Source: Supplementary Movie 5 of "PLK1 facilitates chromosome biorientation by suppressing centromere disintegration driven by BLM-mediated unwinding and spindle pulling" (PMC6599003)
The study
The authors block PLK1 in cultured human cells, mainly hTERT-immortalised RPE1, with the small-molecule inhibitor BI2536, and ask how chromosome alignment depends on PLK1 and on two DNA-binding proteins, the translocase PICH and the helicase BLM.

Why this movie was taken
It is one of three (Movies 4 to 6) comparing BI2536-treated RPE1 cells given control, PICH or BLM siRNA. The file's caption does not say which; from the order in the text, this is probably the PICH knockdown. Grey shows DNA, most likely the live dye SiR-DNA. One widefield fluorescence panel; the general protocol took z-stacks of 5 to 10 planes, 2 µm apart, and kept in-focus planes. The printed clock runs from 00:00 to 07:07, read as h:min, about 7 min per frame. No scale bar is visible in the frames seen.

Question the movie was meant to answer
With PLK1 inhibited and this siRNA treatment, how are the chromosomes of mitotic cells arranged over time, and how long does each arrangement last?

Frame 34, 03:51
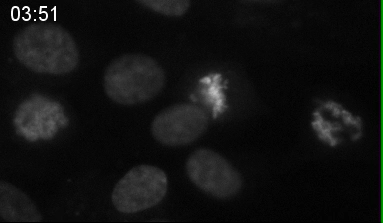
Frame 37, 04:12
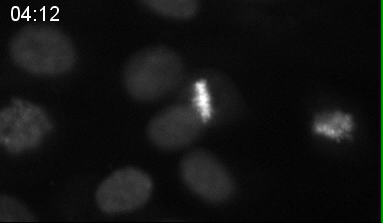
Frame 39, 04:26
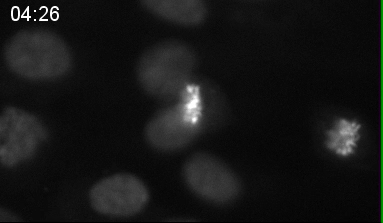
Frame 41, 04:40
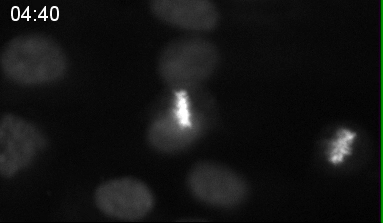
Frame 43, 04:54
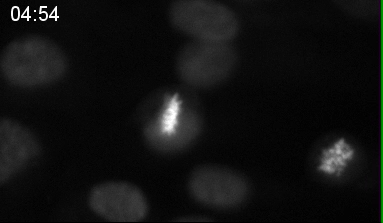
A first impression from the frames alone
Early mitotic exit without sister separation, within about 2 to 4 h of mitosis. Seen: cell 2 loses its rounded outline by 05:36, about 126 to 133 min after probable envelope breakdown. Cell 1 does so by 03:44, after at least 3.6 h of mitosis. Cell 3 may start at 07:00, after about 3.3 h. In cells 1 and 2 the chromatin then spreads and dims as one mass. Established: checkpoint-arrested RPE1 cells often stay in mitosis much longer, and PLK1 supports checkpoint signalling with MPS1 [PMC4728306]. Inference: preserved alignment may leave the checkpoint too weak to hold once PLK1 is blocked. Another reading is that this is not slippage: the checkpoint may be satisfied and cyclin B degraded while sisters fail to part, for example because retained arm cohesion or poor cohesin cleavage holds them. The notes did not separate these two routes.

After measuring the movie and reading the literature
Chromosomes scatter, then cells leave mitosis undivided
With the kinase PLK1 blocked and, judging by movie order, PICH or BLM depleted, four of six followed cells clearly left mitosis as one undivided mass of DNA about two to three and a half hours after entering it, which the parts of the paper I read do not mention.

The missing tests come first. No movie carries a cyclin B, MAD1 or separase marker, and the matched siRNA control shows a single cell. What makes these cells leave mitosis, and whether the knockdown matters, is therefore untested. The siRNA identities are themselves inferred from movie order.

The observation is real. In Supplementary Movie 5, cell 2 forms a prometaphase ring at 03:30, holds a plate until about 05:08, loses it at 05:15-05:22 and begins spreading at 05:29. Its DNA peak falls from 247 to 49 while its area grows from 594 to about 1900 pixels, and no two masses separate. Cell 1, already condensed when filming starts, disperses at about 03:00 and is plainly decondensing by 03:51; a focus change hides the exact moment. Cell 3 shows only a possible start. Movie 6 shows the same ending in two of three followed cells, at about 2.1 and 3.5 hours; the third stays condensed for more than five hours. Together, four of six followed cells clearly exit as one nucleus.

Comparison with other conditions is suggestive only. Two Movie 1 cells under BI2536 alone look condensed for at least three hours (by eye), and Fig. 1c draws every such cell as collapsed until recording ends. Movie 4's one control cell remains condensed for 3.3 hours, a window that covers only two of the four exits.

In the four clear cases the final scatter of the plate precedes decondensation by about 7 to 35 minutes. The paper calls this scatter 'polo' and attributes it to failing kinetochore attachment; its strips stop there. Some of it may be the opening of exit. Several measurements argue for caution: a Movie 6 cell loosens twice and realigns, cell B spends an hour as a rounded cluster first, and the published siPICH strip scatters and recovers. Attachment may also simply fail first.

Slippage is my leading reading, because PLK1 helps maintain the checkpoint and BI2536 alone can end in slippage in rat fibroblasts, the nearest paper I opened. Satisfied checkpoint with failed sister separation remains a serious rival. PICH loss has been reported to activate the checkpoint, which counts against a simple weakening by knockdown.

I found no mention of exit in Figs 1, 7 and 8 or in the text and supplement passages read. Supplementary figure pages and source data were not viewed. This is a known kind of event in an unreported setting; the authors' 50-60 recorded cells per condition could settle its timing.

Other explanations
1. Checkpoint satisfied, cyclin B lost, sisters fail to part: about 0.3. For: long plates before exit, while unaligned BI2536-only cells stay arrested. Against: plates scatter before decondensing. That could also follow falling CDK1 activity, so the movie cannot decide.
2. Independent of the above: exit is not due to the knockdown but to transfection, imaging dose or chamber condition: about 0.35. The matched control, Movie 4, is one cell for 3.3 h. Cells 2 and A exit at about 2 h, inside that window, but cells 1 and B exit only at about 3.4-3.5 h, outside it.
3. Focus or bleaching artefact: under 0.03. Cell 2 dims in frames where neighbours are sharp (frames 49, 50, 54, 61).
4. Death in mitosis: under 0.05. Chromatin enlarges 2-3-fold and smooths; no fragmentation seen.
5. Anaphase seen end-on: under 0.1 for any one cell; no pair of nuclei appears later.

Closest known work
Nearest opened: PMC2945759: BI2536 alone temporarily arrests primary rat fibroblasts, followed by death or checkpoint slippage and aneuploidy. Same outcome. What is left as new: its occurrence within about 2-3.5 h, after a held plate, in RPE1 cells of the two probable knockdown movies. 
PMC4728306 (opened): PLK1 activity maintains the checkpoint; slippage of nocodazole-arrested U2OS cells when Aurora B is also limited; cites PLK1-MPS1 cooperation in RPE1. Differs: no spindle, second inhibitor, no PICH/BLM. 
PMC11806350 (opened): PICH loss activates the checkpoint and raises Bub1; opposite to a simple weakening by PICH loss, with PLK1 active. 
PMC4218841, PMC4496220, PMC4773433: search abstracts only. PMC5528686: title only, not open. 
No exit timing after PICH or BLM depletion under PLK1 inhibition was found in five searches.

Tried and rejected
Focus and bleaching were checked by sharpness, peak, area and summed signal and rejected for cell 2. 'Exit is generally early' was narrowed to 4 of 6 followed cells. 'Scatter marks exit' was narrowed to the final scatter, because of reversible scatters. The automatic Movie 1 tracks swapped objects, so its two cells were judged by eye: one condensed 01:10-04:20, with uncertain identity afterwards under a blurred nucleus; one condensed 03:20 to about 06:50. Movie 4 is saturated when brightened and gives one weak negative.

